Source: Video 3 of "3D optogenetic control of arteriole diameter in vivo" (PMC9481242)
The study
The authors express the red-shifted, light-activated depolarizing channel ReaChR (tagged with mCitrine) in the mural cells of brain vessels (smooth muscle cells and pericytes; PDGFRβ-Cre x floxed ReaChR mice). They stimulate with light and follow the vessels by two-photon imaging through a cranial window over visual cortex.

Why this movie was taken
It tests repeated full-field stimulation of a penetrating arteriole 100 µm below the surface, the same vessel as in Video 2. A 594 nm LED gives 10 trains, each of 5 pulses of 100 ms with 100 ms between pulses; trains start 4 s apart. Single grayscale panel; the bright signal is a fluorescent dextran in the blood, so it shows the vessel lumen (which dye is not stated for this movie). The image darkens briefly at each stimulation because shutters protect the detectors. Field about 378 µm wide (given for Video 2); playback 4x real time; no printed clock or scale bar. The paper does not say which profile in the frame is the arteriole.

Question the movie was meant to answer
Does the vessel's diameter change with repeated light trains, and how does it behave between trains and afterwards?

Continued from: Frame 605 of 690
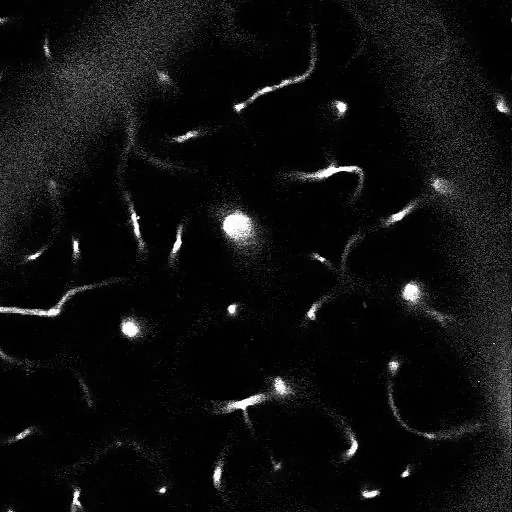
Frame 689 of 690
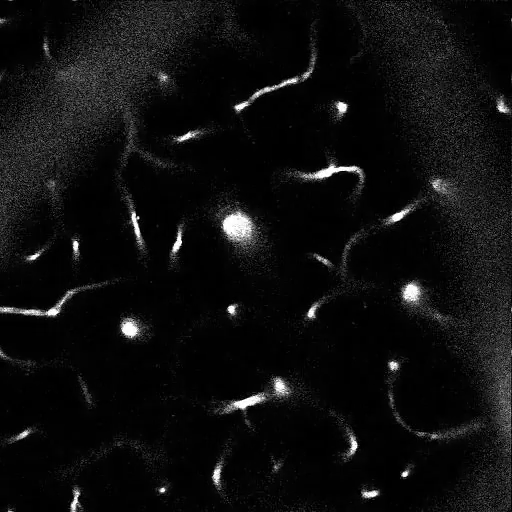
The smooth muscle around the central arteriole is holding a steady, relaxed tone, about 33 s after the tenth train. Its lumen stays at 20.5-21 µm, equal to or slightly above its 20 µm rest, and the two smaller round lumens remain at 12-13 µm. No narrowing or shared dimming appears.

Taken with the earlier frames, each of the ten trains drove a contraction of roughly 11-21% from the width just before it, peaking 1.5-2.5 s after light onset. The muscle relaxed substantially but not fully in each 4 s gap, so the vessel cycled below its resting width and at its narrowest was about a third smaller than at rest. Once stimulation stopped, the fast relaxation was followed by a slow one lasting about 20 s. Calcium removal and myosin dephosphorylation therefore nearly kept pace with the trains, leaving a modest, reversible build-up of tone and no fatigue.

One smaller round vessel contracted and relaxed fully with the same rhythm; the other did not. Capillaries show no clear change of width. Pericytes carry ReaChR too, but changes below about 1 µm would be missed here.

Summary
The large central vessel behaves like a penetrating arteriole whose smooth muscle contracts with each train of light. ReaChR probably depolarizes the muscle and opens calcium entry that drives myosin; calcium clearance and dephosphorylation then release the wall. In arteries carrying a related channelrhodopsin, contraction depends largely on voltage-gated calcium channels (PMC5979753). Timing here assumes that trains about 37 frames apart are 4 s apart.

The lumen rested at 20 µm until the first train at about 5 s (frames 45-51). It narrowed to 15.7 µm about 2.5 s after light onset and reopened only to about 17 µm. Nine more trains followed, the last near 41 s (frames 375-381). For trains two to five the lumen cycled between about 14 and 17 µm; by the last two, between about 13.5 and 15.7 µm. After the tenth train it reopened to about 17 µm within 4 s, then widened slowly, passing 20 µm roughly 20 s after that train and ending near 21 µm.

A second vessel responds: the small round lumen with no capillary attached dips from about 13 to 10.5-12 µm after every train and recovers fully in each gap. The other small round lumen, which has a capillary leading off it, never narrows.

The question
Yes. The arteriole narrows after each of the ten trains, by 11-21% from its width just before and by 21-34% from rest. It reopens substantially, but not completely, between trains, and recovers after the series. Residual constriction appears after the first train, holds through the middle of the series and grows modestly towards the end. The muscle does not tire: the lumen still reaches its narrowest width after the tenth train, and the later swings are smaller mainly because it relaxes less.

The best evidence is the scalloped lumen edge across frames 45-410. Frames 69, 209 and 389 show narrowed lumens, 79, 191 and 263 partial reopening, and 689 recovery. The same two vessels narrow after the single train of Video 2, the central one from 20 to 15 µm.

Width is blacked out during the light, so the onset of contraction is hidden. The non-responding round lumen argues against detector recovery or a depth shift as the cause of the quick narrowing, but the slow drift in lumen size runs in parallel with a depth shift and may partly reflect it.

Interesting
1. The tissue moves slowly as well as pulsing. Some capillaries fade progressively over the ten trains while others brighten or appear, with little change of width, and the pattern returns over about 30 s, alongside the slow widening of the arteriole. Constricting vessels may have reduced blood volume and shifted the cortex. I am fairly confident of the shift, not of its cause. Fast z-stacks, with ReaChR-negative controls, would test it.

2. The central arteriole recovers in a fast phase (2-3 s) and a slow one (about 20 s), ending slightly wider than at rest. Lingering myosin phosphorylation or Rho-kinase activity could explain the slow phase, and metabolic vasodilation the small excess; depth shift could contribute to both. Longer recordings with calcium imaging, Rho-kinase inhibition and z-stacks could separate them.

3. Two round lumens of the same size behave differently. The one that contracts is probably a second arteriole; the one that does not may be a venule, whose mural cells are described as lacking smooth muscle actin (PMC10771846), or an arteriole with little ReaChR. The contracting one starts later than the central vessel and relaxes sooner and fully, so the carry-over of tone is not shared by all responding vessels. Tracing both to the surface and imaging mCitrine would settle their identity.

